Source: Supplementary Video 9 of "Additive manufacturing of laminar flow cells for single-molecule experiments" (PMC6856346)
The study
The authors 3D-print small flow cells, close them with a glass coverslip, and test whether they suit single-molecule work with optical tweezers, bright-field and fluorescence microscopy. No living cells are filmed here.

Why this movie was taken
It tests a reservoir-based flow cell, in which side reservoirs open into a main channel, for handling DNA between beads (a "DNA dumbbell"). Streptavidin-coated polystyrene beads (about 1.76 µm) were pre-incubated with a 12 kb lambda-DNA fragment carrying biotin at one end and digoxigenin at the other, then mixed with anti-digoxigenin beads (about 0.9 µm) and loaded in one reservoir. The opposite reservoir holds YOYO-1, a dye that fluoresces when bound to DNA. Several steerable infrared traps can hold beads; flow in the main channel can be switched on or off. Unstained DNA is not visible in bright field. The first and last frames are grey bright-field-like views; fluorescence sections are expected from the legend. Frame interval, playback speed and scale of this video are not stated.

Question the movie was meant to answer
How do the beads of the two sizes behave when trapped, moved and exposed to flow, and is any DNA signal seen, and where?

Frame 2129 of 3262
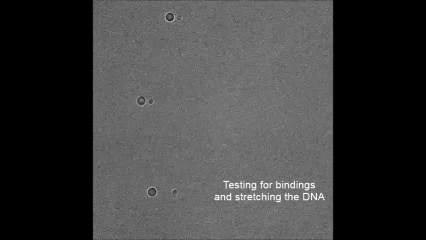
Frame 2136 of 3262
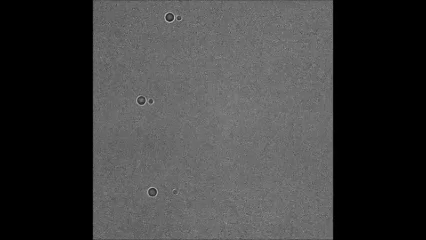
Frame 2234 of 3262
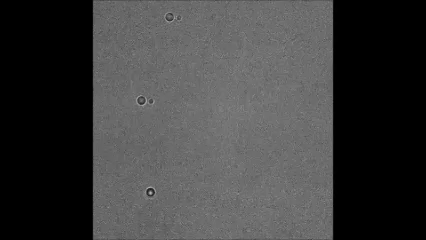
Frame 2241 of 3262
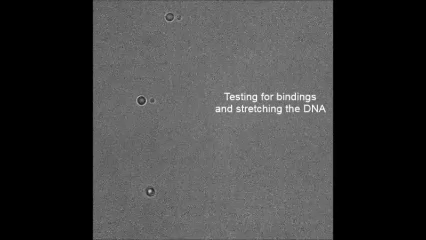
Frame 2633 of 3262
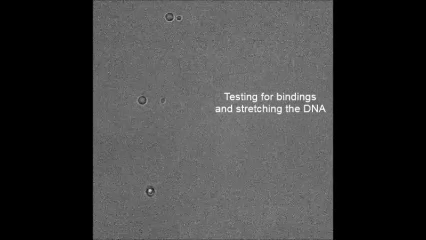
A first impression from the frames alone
Escaped small beads snap back to their partner and the large bead recoils, a mechanical sign of a DNA link without stain. Seen: each small bead is drawn out slowly to about 4-4.4 µm between centres and the large bead follows by about 0.3-0.4 µm. The small bead then returns abruptly (about 2143, 2503, 3037) and the large bead goes back to its start. In pairs lost earlier, the freed bead moved 7-10 µm or more from its partner. Known: a fully extended 12 kb DNA is about 4 µm long. Inference: the direction a freed bead takes reports tethering in one event, in plain bright field, with no force calibration. Steering of both traps remains the main alternative.

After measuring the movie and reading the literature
Bead pulled from its partner snaps back
In all three bead pairs that were pulled apart, the small bead later sprang back towards its larger partner and the larger bead returned to its starting place, as an elastic link would cause; glowing dye showed such a DNA link in the only pair still held apart.

The cause of release cannot be tested here: there are no trap logs, DNA-free pairs or enzyme controls. What can be measured supports a tether, but not everything the first reader drew from it.

Three pairs of beads survive, and each is tested by drawing the small bead away. In 4 of 4 pulls the large bead hardly moves at first and is then dragged 1.5-1.8 pixels out of place, over ten times its resting scatter. The middle pair, pulled twice, traced the same course. In 3 of 3 pairs the small bead later came back and the large one returned to its start, within one or two six-frame samples. The middle pair's second pull was held and did not snap.

An elastic link explains this best. Cross-talk between light traps should be strongest at short distance; here displacement grows with distance, and neighbours stay within 0.07 pixel. Taking the camera pixel from Methods and assuming the full field is shown, centres reach 4.8-5.4 µm apart, leaving 3.5-4.1 µm between surfaces, close to 4.08 µm for 12 kb DNA. This is not an exact length: polymer fits beat a straight line in only 2 of 4 pulls and gave scattered lengths, and jitter did not fall under tension.

The strongest evidence comes later. The middle pair, still held apart, has a thin fluorescent bridge in 19 of 19 sampled frames. The other two pairs had collapsed, and the topmost showed no fluorescence, so DNA there is inferred.

The snap itself says less than claimed. An elastic tether returns the large bead whether the small one escapes, is let go, or is carried back. In the lowest pair the small bead had moved most of the way inwards while still dark, turning bright only in the next sample. In the middle pair it was recaptured near its start, so its trap was certainly moved back. Defocus timed to the snap is clear in 2 of 3 pairs. Earlier losses without return occurred during movement or flow and are not matched controls. No other movie opened contains a pair.

The finding is real and ordinary. The authors caption these pulls as testing for binding and stretching DNA. For surface-anchored DNA they state that bead behaviour in bright field verifies anchoring and that DNA resistance makes the bead fall out. Stretching DNA between two trapped beads is established. What remains is a small unreported measurement: how far the second bead follows and returns.

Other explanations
1. Small trap moved back, switched off or jumped beyond reach, with a tether present: fits every frame; the middle bead was recaptured near its start, so that trap certainly returned. 30-50% by event. Changes the cause of release, not the tether.
2. Operator moved both traps, no tether: steerable traps, no logs. Against: following grows with distance in 4 of 4 pulls and returns with the small bead in 3 of 3 pairs. About 4% for the lowest and topmost; excluded for the middle pair by its bridge.
3. Hologram cross-talk within a pair: would be largest at short separation, but displacement grows with distance; neighbours at most 0.07 px. About 2%.
4. Flow or capture by the large bead's trap alone: starts about 5 µm away, beyond usual trap reach (established knowledge), and does not explain the large bead's following. About 2%; probably explains final merging only.
5. Several DNAs or another sticky link: not excluded in lowest and topmost, about 5%.

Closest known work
Nearest: PMC6856346 (source, opened): the same stain-free bright-field tether test and bead leaving its trap, for a surface-anchored bead; new here is only the measured following and return of the second bead in the dumbbell movie. PMC8019724 (opened): DNA stretched between two trapped microspheres, non-linear elasticity fitted, bead escape at high force mentioned; calibrated force rather than plain video. PMC11027178 (opened): dual-trap workflow tethering one DNA between two beads and checking its quality; uses force and fluorescence. PMC5589850 (opened): searched terms gave no match, not used. Title-and-abstract searches found no paper centred on freed-bead direction.

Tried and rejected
Exact contour length from worm-like-chain fits: unstable, better than a line in 2 of 4 pulls. Lower jitter under tension: not seen, y jitter rose. First small-bead tracker often lost the bead, replaced by a continuity tracker. Apparent cross-talk of 0.8-1.5 px in a check came from merged beads or a pair's own pull; restricted windows gave at most 0.07 px. Earlier losses as negative controls: 3 of 3 inspected (655-667, 1423-1447, 1789-1837) show loss without return, but during stage movement or flow and from short separation, so not matched. Tests not possible: trap logs, DNA-free pairs, DNase.

